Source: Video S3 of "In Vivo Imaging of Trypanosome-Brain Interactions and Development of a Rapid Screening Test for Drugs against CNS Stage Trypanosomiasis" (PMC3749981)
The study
The authors infect mice with Trypanosoma brucei brucei strain GVR35 and follow the parasites in living animals, using whole-body bioluminescence imaging and multi-photon microscopy of the brain surface, with and without trypanocidal drugs.

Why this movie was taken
Parasites without a fluorescent protein need a stain to be seen by multi-photon microscopy, so DB75, an intrinsically fluorescent diamidine, was tested. It was injected intravenously (10 mg/kg) into an infected, anaesthetised mouse, and the meninges were imaged through the thinned skull. Excitation 750 nm; blue is taken to be DB75 emission (the caption gives no colour key). A vascular marker was usually co-injected, but none is named for this movie. The related figure inset is from day 10 of infection, 25 min after injection; whether the parasites are wild type or luciferase-expressing is not stated. Single panel, frame width 121 µm; the printed clock runs from 0 to 5.546 s over 29 frames, about 0.2 s apart.

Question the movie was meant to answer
After intravenous DB75, what becomes fluorescent in the meninges, in host tissue and in any parasites present, and does anything labelled move?

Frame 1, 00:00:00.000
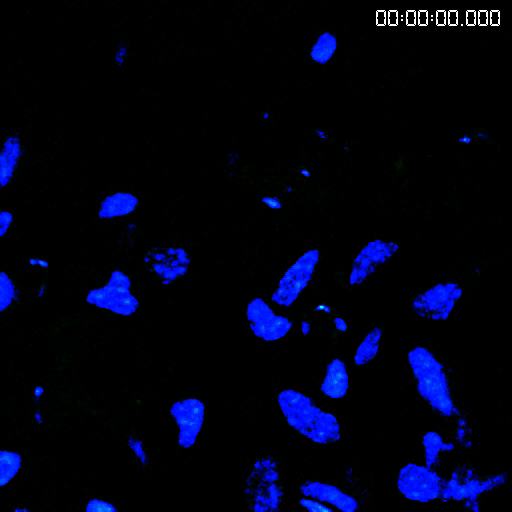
The meninges are thin connective-tissue membranes over the brain, carrying blood vessels, fibroblasts and resident immune cells; in *T. brucei* infection they also hold parasites and recruited leukocytes. DB75 is a diamidine that binds the minor groove of AT-rich DNA. In trypanosomes it is known to enter through membrane transporters and concentrate in the nucleus and in the kinetoplast, the packed mitochondrial DNA beside the flagellar base. The experiment asks whether intravenous DB75 marks unlabelled parasites here, and whether they still swim.

DB75 has already reached this tissue and entered host cells, where it appears confined to nuclei. Smooth or mottled oval nuclei, mostly about 7–15 µm long, probably belong to fibroblasts and endothelium, while bent or lobed ones could be leukocytes; shape alone cannot settle this. Cytoplasm and vessel lumens stay dark, so vessels cannot be traced.

Between the host nuclei lie much smaller bodies, about 1–4 µm, several in pairs roughly 4–7 µm apart, some with one brighter, compact member. That fits a trypanosome's kinetoplast and nucleus, with the rest of the cell at most faintly stained. Host nuclear fragments or clipped optical sections could look similar, so movement will be the stronger test; one frame cannot show it.

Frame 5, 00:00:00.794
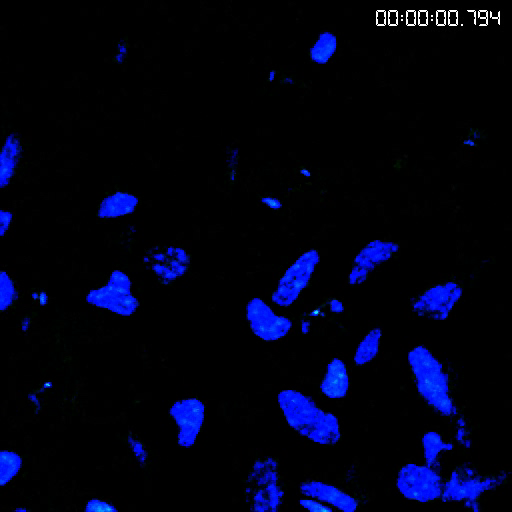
Some of the small DB75-labelled bodies move by themselves, which strengthens their reading as live trypanosomes: the host nuclei around them hold position, so tissue pulsation cannot explain it. One body in the upper tissue travels steadily, about 9 µm in 0.8 s. A cluster beside the left-hand host nuclei jumps roughly 8 µm in the first 0.4 s, then nearly stalls; its parts travel together, as DNA bodies in one cell would.

The pair below that cluster swings away and returns while turning, and a small nucleus in the central group rocks by up to about 4 µm beside a bright compact spot. Such reversals and differing directions argue against simple blood flow and suggest flagellar beating, perhaps in cells tethered or hemmed in by matrix; the flagella themselves are unstained. Several other small bodies stay put, so they may be host fragments or immobile parasites. Bound DB75 has evidently not stopped the moving ones.

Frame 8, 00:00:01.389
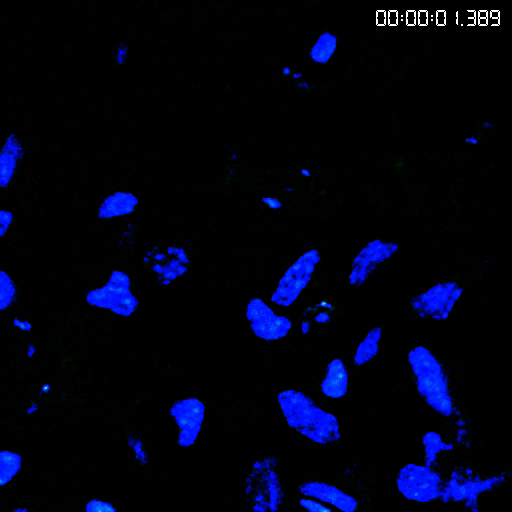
The parasites keep propelling themselves, and the pause noted in the left cluster was only temporary. It holds for another 0.2 s, then travels about 7 µm past the neighbouring host nucleus in 0.4 s. This is within the range reported for swimming *T. brucei*. A small body just below it shifts about 6 µm the same way, so both may belong to one cell, or to two moving together. The parasite in the upper tissue meanwhile slows, advancing about 3 µm overall. Such stop-and-go progress fits a beating flagellum meeting changing resistance in the matrix.

In the central group, the bright spot, probably a kinetoplast, and the small nucleus shift and return. They then swing abruptly so that the line between them turns by roughly 100° and shortens from about 5 to 3 µm. One cell bending or rolling in place would explain this, though two entangled cells remain possible. A dimmer body beside them stays fixed, as do the host nuclei, ruling out tissue motion.

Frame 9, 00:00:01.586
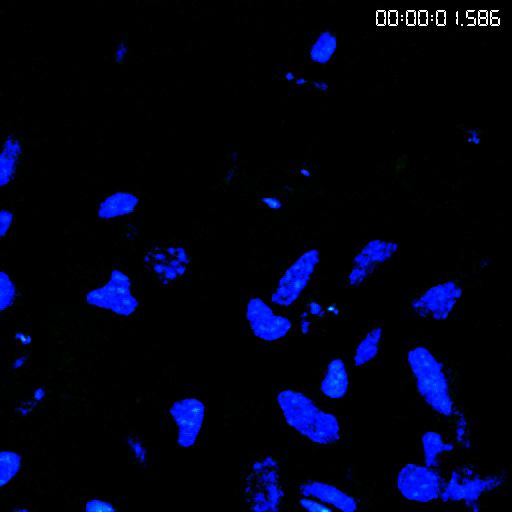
The left parasite keeps swimming in the same direction at about the same pace. Its upper DB75-labelled body advances about 3 µm and the one below it about 4 µm, slightly sideways. They stay about 6 µm apart while the line between them tilts by some 25–30°, as in one flexing cell, though two cells travelling together still fit. The upper body also becomes more curved, probably from bending, partly from movement during the scan.

In the central group, the turn continues rather than recoiling. The bright spot and small nucleus again lie side by side, about 4 µm apart, but they have now exchanged sides: the line between them swings on by nearly 90°, completing about half a turn in 0.4 s. The fixed body beside them has not moved. One cell swinging or rolling end over end in a confined spot would explain this, driven by its flagellum without net travel.

Below the uppermost host nucleus, three small bodies straighten into a row. Two shift nearly 2 µm and the third about 4 µm, so the row lengthens. A parasite straightening could do this. Three DNA bodies might mean a dividing cell, but later work on mouse meninges found no sign of trypanosome division there (PMC4400075), so two neighbours are likelier.

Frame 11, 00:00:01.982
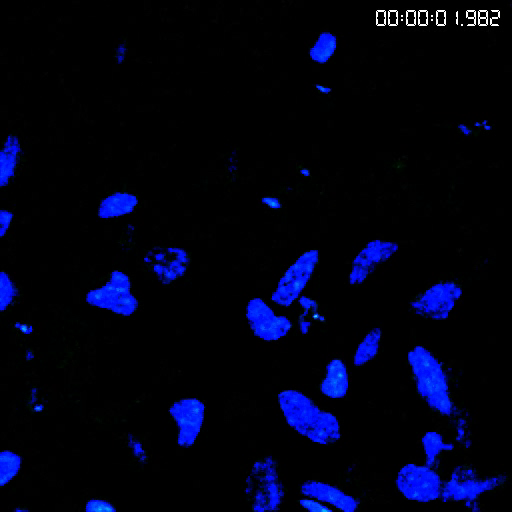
The parasites are now mostly turning and bending rather than travelling. In the pair lowest along the left side, the compact DB75-labelled spot and its dimmer partner exchange sides, turning through about 120° around a nearly fixed midpoint, with no net travel. That is best explained by a kinetoplast and nucleus carried in one cell rolling or pivoting under its flagellum. The left parasite above it pauses, then shifts 2–3 µm back toward the host nucleus it had passed, so its advance was not sustained.

In the central group, the bright spot sweeps about 4 µm while the small nucleus moves 2–3 µm, and the body beside them again stays fixed.

Near the right edge, a cell has probably turned end for end. Earlier its brighter compact body lay on the inner side and a dimmer partner swung about beyond it, toward the edge. The clustered bodies now reopen about 4 µm apart, with the dimmer, elongated one on the inner side, so its presumed nucleus faces into the tissue. Below the uppermost host nucleus, the row of three becomes two, then one, probably by tilting or leaving the plane. Such changes make body counts unreliable, weakening the dividing-cell suggestion.

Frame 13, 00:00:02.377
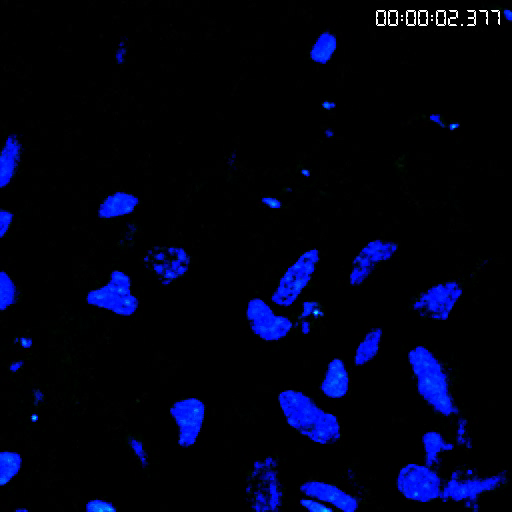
The trypanosome near the right edge has started swimming, and its DNA bodies now give a direction. Both move inward about 7 µm in 0.4 s (roughly 18 µm/s), with the elongated body leading and the more compact one trailing, brightest at the end. *T. brucei* is known to swim flagellar tip first, with the kinetoplast behind the nucleus, so this order fits forward swimming. The gap widens from about 4 to 6.5 µm, then closes as the rear body catches up, probably as the cell straightens and bends again.

The left parasite reverses its brief retreat, its bodies advancing 3–4 µm. They stay about 6 µm apart while turning by some 35°, strengthening the single-cell reading. Below the uppermost host nucleus, the remaining body moves away from it by about 4 µm and a partner reappears nearly 7 µm beyond, supporting movement out of and back into focus. The central group's bright spot shifts only about 1 µm: a lull.

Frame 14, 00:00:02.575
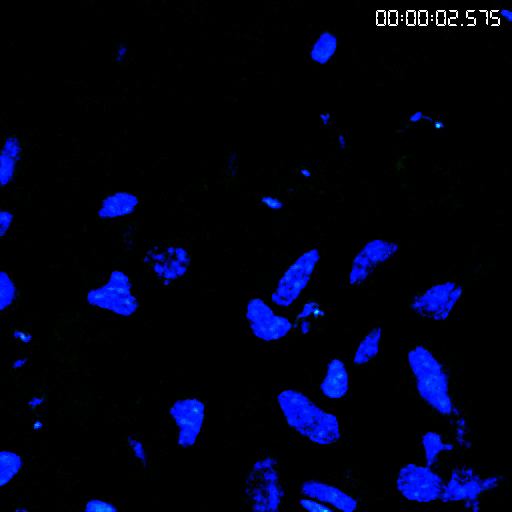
The parasite near the right edge keeps swimming at an undiminished pace and now shows that its two DNA bodies belong to one cell. The elongated nucleus, still leading, advances about 4.5 µm in 0.2 s and the compact, bright presumed kinetoplast follows by nearly 4 µm, stretching the gap to about 5.5 µm. A faint arched strand joins them, and a fainter streak lies ahead of the nucleus. This is probably the curved cell body, perhaps dye in the single mitochondrion that runs along it, or in the cytoplasm; in other infected mice, this dye sometimes labelled the trypanosome cytoplasm as well as its DNA (PMC4400075).

Below the uppermost host nucleus, two bodies move 3–3.5 µm farther from it while staying about 6.6 µm apart, and the line between them turns by some 35°. That constant spacing favours one swimming, turning cell. The lowest left pair drifts nearly 2 µm together, whereas the central group stays in its lull. The host nuclei remain fixed.

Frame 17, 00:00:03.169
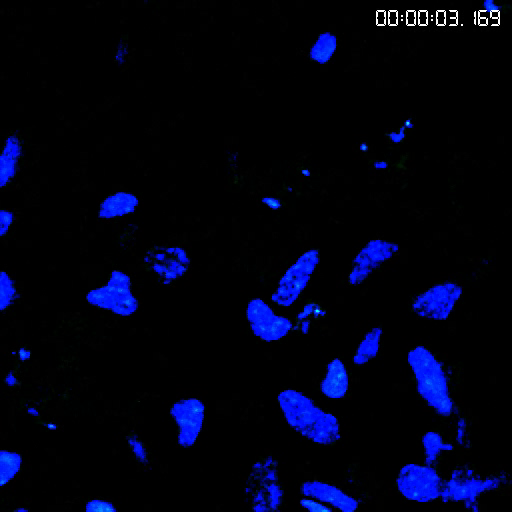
Two parasites now swim toward each other, which a shared flow or tissue shift could not produce. The one that was below the uppermost host nucleus covers about 11 µm in 0.6 s (nearly 19 µm/s), its two DB75-labelled bodies staying 5–7 µm apart. By the end the leading body is elongated and the trailing one compact and brighter, the nucleus-then-kinetoplast order expected of forward swimming.

The parasite from the right edge meanwhile slows and changes course: its nucleus turns away from its earlier path, the nucleus–kinetoplast line swings by roughly 80° and then partly back, and their gap falls from about 6 to 4 µm. Its body is probably bending, and the strand still joins the two. Their nearest bodies close from about 18 to 8 µm; whether this is more than chance is unknown.

The left parasite advances another 4 µm, the lowest left pair turns by about 45° at constant spacing, and the central group and host nuclei barely move.

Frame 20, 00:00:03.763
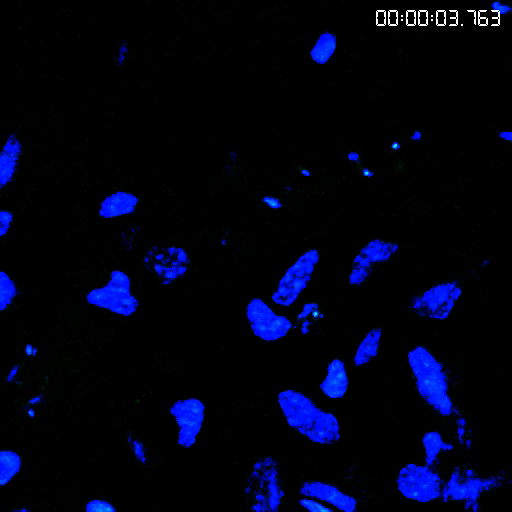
The two converging trypanosomes meet, and within the next 0.4 s two pairs separate, each with its nucleus leading and kinetoplast trailing, so contact or near-contact did not stop either one. At the meeting their nuclei come so close that they briefly look like one elongated body. Whether the cells slipped past each other or each turned back cannot be settled at this frame spacing. Passing keeps both nuclei on course at nearly 19 µm/s and keeps the larger, strand-joined nucleus heading inward, but it needs one kinetoplast to jump about 9 µm in 0.2 s, roughly twice the usual step here. Rebounding needs no step above about 6 µm, but both cells would have to swing round almost end for end at once. Their depths are also unknown. They are called the inward and outward swimmers from here on.

The lowest left parasite bends: its kinetoplast swings about 5 µm, mostly in the last 0.2 s, turning the pair by some 65–70° and shortening its gap from 5.5 to 3.4 µm. The left parasite above it moves up to 3 µm and partly returns. The central group stays in its lull, and host nuclei remain fixed. In the far corner above the right edge, a larger labelled body, about 5 µm long and partly hidden by the clock, shifts 2–3 µm back outward after having moved in; it is probably another motile cell, but its type is open. A further body enters at the right edge, too clipped to identify.

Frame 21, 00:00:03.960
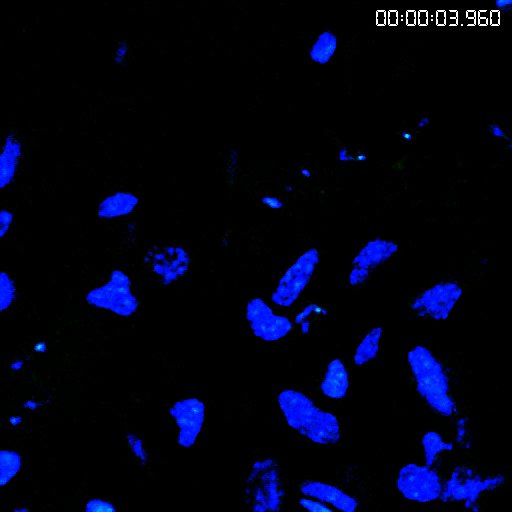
The two trypanosomes that met keep moving apart, and both hold the nucleus-leading, kinetoplast-trailing order of forward swimming. The outward one keeps its speed (both DNA bodies advance about 3.6 µm in 0.2 s), while its nucleus dims, probably as it tilts out of the focal plane. In the inward one the nucleus slows to about 2.4 µm, but the kinetoplast swings nearly 4 µm, turning the line between them by some 40°. The strand joining them is now clearer and bends at the nucleus, so this cell body is probably flexing as it changes course.

The newcomer at the right edge moves 2–3 µm inward, an elongated body with a faint strand trailing behind, probably a third swimming trypanosome.

Beside the left edge, two parasites move apart. The upper one backs away: its bright compact body shifts about 2.4 µm sideways and its dimmer, formerly leading body draws back nearly 2 µm, at almost constant spacing. In the lowest one the kinetoplast swings about 4 µm the other way, so the cell re-extends, its gap growing from 3.4 to about 5 µm. The central group shifts only about 1 µm and host nuclei stay fixed.

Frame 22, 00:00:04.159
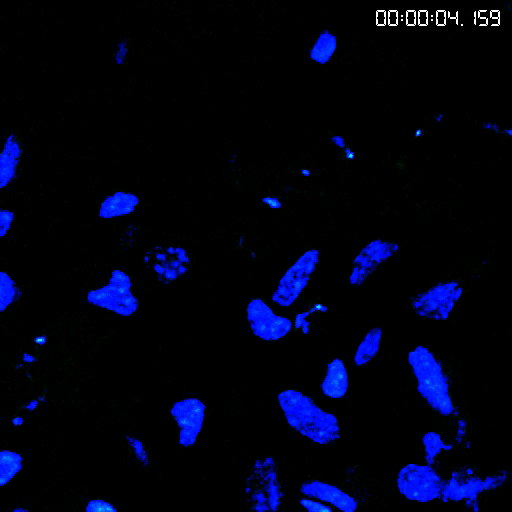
The inward-swimming parasite turns, and the turn now carries its front end. Its nucleus advances about 3.4 µm toward the uppermost host nucleus and the kinetoplast follows by nearly 3 µm. The line between them swings by some 45°, undoing the kinetoplast's last swing, yet they stay about 4 µm apart: the rear flicked out and the cell has straightened behind its nucleus on a new course. The outward swimmer holds its course, though its nucleus keeps dimming, probably as it leaves the focal plane.

Behind the newcomer at the right edge, a second DB75-labelled body appears about 4 µm back along its trailing strand, a likely kinetoplast that strengthens its reading as a trypanosome. The larger body in the corner above has left the field or plane.

In the central group, the bright spot and nucleus separate from about 3 to 5 µm, exposing a thin strand between them. That favours one flexing cell over two entangled ones. The left parasite keeps backing: its dimmer presumed nucleus draws in by about 3 µm while the bright body moves less than 2 µm, closing the gap from about 7 to 5 µm, probably by bending. The lowest left pair pauses, and host nuclei stay fixed.

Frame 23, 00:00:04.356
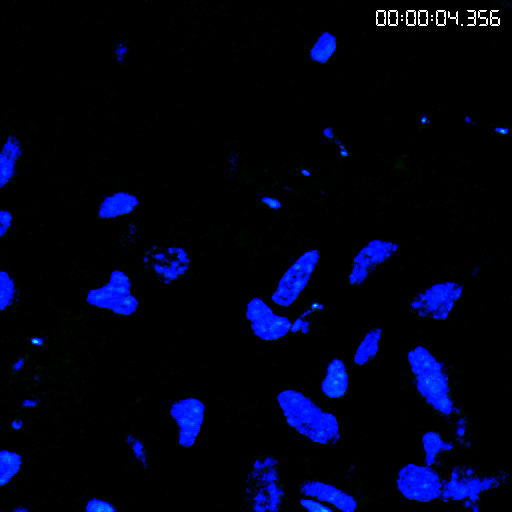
The trypanosomes keep swimming by bending and straightening, and in two of them the front has just run ahead of the rear. In the inward swimmer, the nucleus advances about 3 µm but the kinetoplast only 1.5 µm, stretching their gap from 4 to nearly 6 µm along a thin, beaded strand. In the left parasite, the leading body moves nearly 3 µm and the brighter rear one about 1 µm, reversing its last shortening. The flagellum is known to pull from the front, so a lagging rear fits, though tilting in depth could also change the gap.

The outward swimmer's kinetoplast moves about 3 µm, while its dimming nucleus is no longer clear, probably out of focus. The newcomer's kinetoplast is now fully inside the edge. A small body about 8 µm ahead of it, with a faint tail toward it, is probably its nucleus, but could be the outward swimmer's.

The central strand straightens slightly, the lowest left pair barely turns, and host nuclei stay fixed.

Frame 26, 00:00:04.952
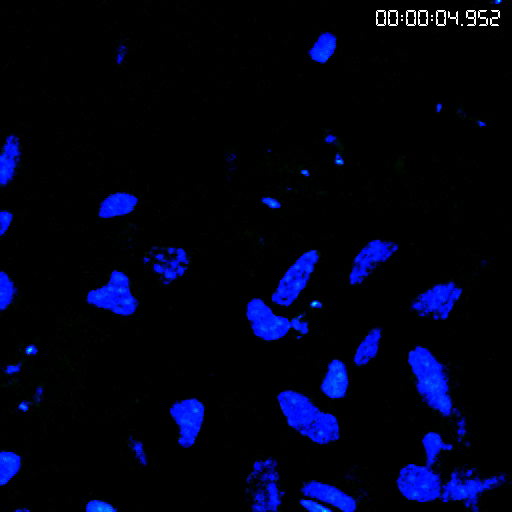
The trypanosomes keep beating, and the inward swimmer has stopped gaining ground: it edges toward the uppermost host nucleus, then backs off 3–4 µm with its kinetoplast now moving first. That is probably a flagellar beat reversal, which *T. brucei* is known to make when its path is obstructed (PMC3499580), though recoil could also do it.

At the right edge, the small body I could not assign moves inward about 2.5 µm while the newcomer's kinetoplast follows by 5 µm, trailing a strand toward it. The outward swimmer's kinetoplast heads the opposite way, curving about 5 µm, so the body is most likely the newcomer's nucleus, and these two cells are converging. The gap within the newcomer falls from nearly 9 to under 6 µm, probably as the cell bends.

The lowest left parasite, until now mostly pivoting, travels about 4 µm, its dimmer body leading and the compact one trailing, while the parasite above creeps 2 µm the other way. In the central group the nucleus changes outline beside a nearly fixed kinetoplast, partly because it now lies over the fixed body there. Near the fixed bodies at the centre, a faint pair about 3 µm apart drifts slowly, probably another parasite mostly out of focus. Host nuclei stay put.

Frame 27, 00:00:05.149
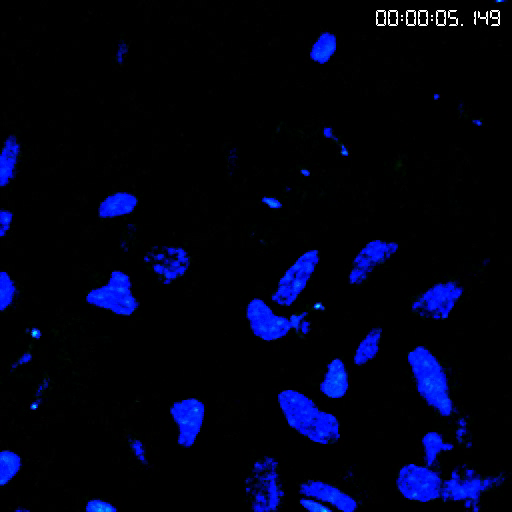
The left trypanosome has switched from creeping forward to backing up. Its bright compact body, the likely kinetoplast, goes about 4 µm back toward the host nucleus the cell had passed, and the dimmer, now stretched nucleus follows by a similar distance. Their spacing stays near 6 µm while the line between them turns about 20°, so the whole cell moved. A reversed flagellar beat probably drives this, though recoil from an obstacle or a push from a neighbour could too: the lowest left pair shifts 2–2.5 µm roughly the same way. Its dimmer body also lengthens toward its kinetoplast, probably as that cell straightens.

The inward swimmer stops retreating. Its nucleus regains about 1.5 µm toward the uppermost host nucleus and its kinetoplast follows by 2–2.5 µm, with the joining strand clear again. Its backing was therefore brief, which makes recoil as plausible as beat reversal.

The newcomer's kinetoplast advances only about 1 µm. The central kinetoplast barely moves, and host nuclei stay fixed.

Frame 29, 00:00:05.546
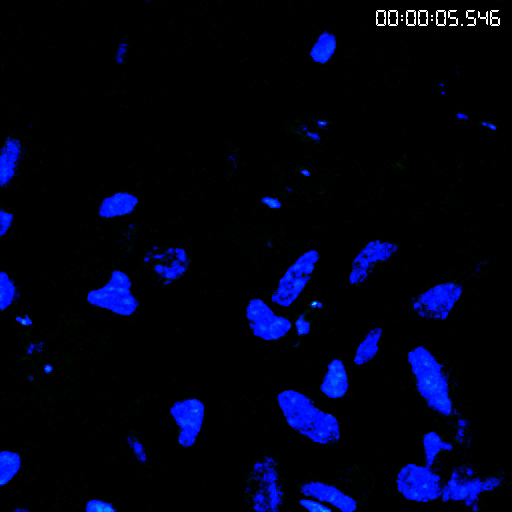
The lowest left trypanosome has changed from mainly pivoting to swimming. Its compact presumed kinetoplast travels about 9 µm in 0.4 s (some 23 µm/s), with a dimmer body probably its nucleus leading. By the end that body lies beside the left parasite's nucleus, so their assignment is uncertain. The left parasite itself turns by some 50° at a near-constant 6–7 µm spacing, mostly in the first 0.2 s, as its midpoint backs up nearly 3 µm.

The inward swimmer's kinetoplast most likely swings past its nucleus, turning the pair by roughly 100° and shortening the gap from 6 to under 4 µm, so this cell is bending or rolling rather than advancing. The central parasite's nucleus comes to lie over the fixed body beside it, so the two look like one, with a strand to its nearly fixed kinetoplast. Near the right edge, the outward swimmer's kinetoplast moves on and fades to two faint spots, probably leaving the focal plane, while the newcomer's presumed kinetoplast slips about 2 µm back toward the edge.

Intravenous DB75 has thus lit fixed host nuclei and probable parasite DNA, and several labelled parasites stay motile to the end; these seconds cannot show whether the drug later harms them.

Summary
DB75, a DNA-binding diamidine, reached the meninges from the blood. It lit host nuclei, probably of fibroblasts, endothelium and leukocytes, which stayed fixed throughout. Between them were small paired bodies, best explained as nuclei and kinetoplasts of trypanosomes whose flagella stayed unstained. From 0 to 1.6 s one parasite near the left edge advanced in bursts past a host nucleus, while the central one rocked and then turned through half a circle in place. Around 2.0 s turning and bending dominated, and the parasite near the right edge probably turned end for end. From 2.4 s two parasites swam toward each other at nearly 19 µm/s. They met between 3.2 and 3.8 s, and two cells then moved apart, nuclei leading and kinetoplasts trailing; whether they passed or each turned back is unresolved. The inward swimmer then turned, stalled, backed off briefly and ended bending near the uppermost host nucleus (4.0–5.5 s). A third probable parasite entered from the right edge. A larger body, about 5 µm long, moved in and back out at the far corner (2.2–4.0 s). Late on, the left parasite backed up and the lowest left one began travelling (4.4–5.5 s). Beating flagella, meeting changing resistance, probably drove this stop-and-go movement.

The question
The movie largely answers it. It clearly shows DB75-labelled host nuclei, fixed from 0.000 to 5.546 s, and small labelled bodies that move independently among them. Movement is plain at 0.794 and 1.389 s, and strongest from 2.377 to 3.763 s, when two pairs travel in opposite directions; shared flow or tissue pulsation cannot explain that. Paired bodies with near-constant spacing, nucleus-first order and a joining strand (2.575, 4.356 s) make trypanosomes by far the likeliest identity, though no independent parasite marker is shown. Meningeal T cells in infected mice average about 12 µm per minute (PMC4400075), about a hundred times too slow. In the study's companion movie of a mouse cured with diminazene, DB75 still lights host nuclei but no bright moving bodies appear, which supports parasites as the source. Vessels are not visible here, so whether the parasites are inside or outside them is unresolved; in later work, extravascular ones were essentially confined to the dura up to day 40 (PMC4400075). The same group reported movement unaffected for up to 3 h after the dye (PMC4400075). Without pre-injection images, autofluorescence and background labelling cannot be judged.

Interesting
1. The central parasite's presumed kinetoplast ends within about 2 µm of its start despite large swings, while its nucleus circles it and finally overlaps a fixed body. The cell may be held at its rear by matrix or a host cell. Moderately confident. Test: image fluorescent parasites with labelled collagen and host membranes, faster and in depth.

2. A thin, sometimes beaded strand joins the DNA bodies in several parasites. It could be DB75 in the single mitochondrion or cytoplasm, or out-of-focus or scan-smeared DNA signal. The strand is fairly certain, its identity is not. Test: co-stain with a mitochondrial dye, or collapse the membrane potential.

3. The cells in the upper right keep to one winding route: after the meeting, each swimmer stays within about 3.5 µm of the path by which a parasite had come the other way. A channel in the matrix could guide them, though cells retracing their own paths would look similar. Low to moderate confidence. Test: image collagen by second-harmonic signal together with fluorescent parasites and map many tracks. By contrast, two small bodies near the centre, about 10–11 µm apart, never move; they could be host fragments, or a dead or trapped parasite.

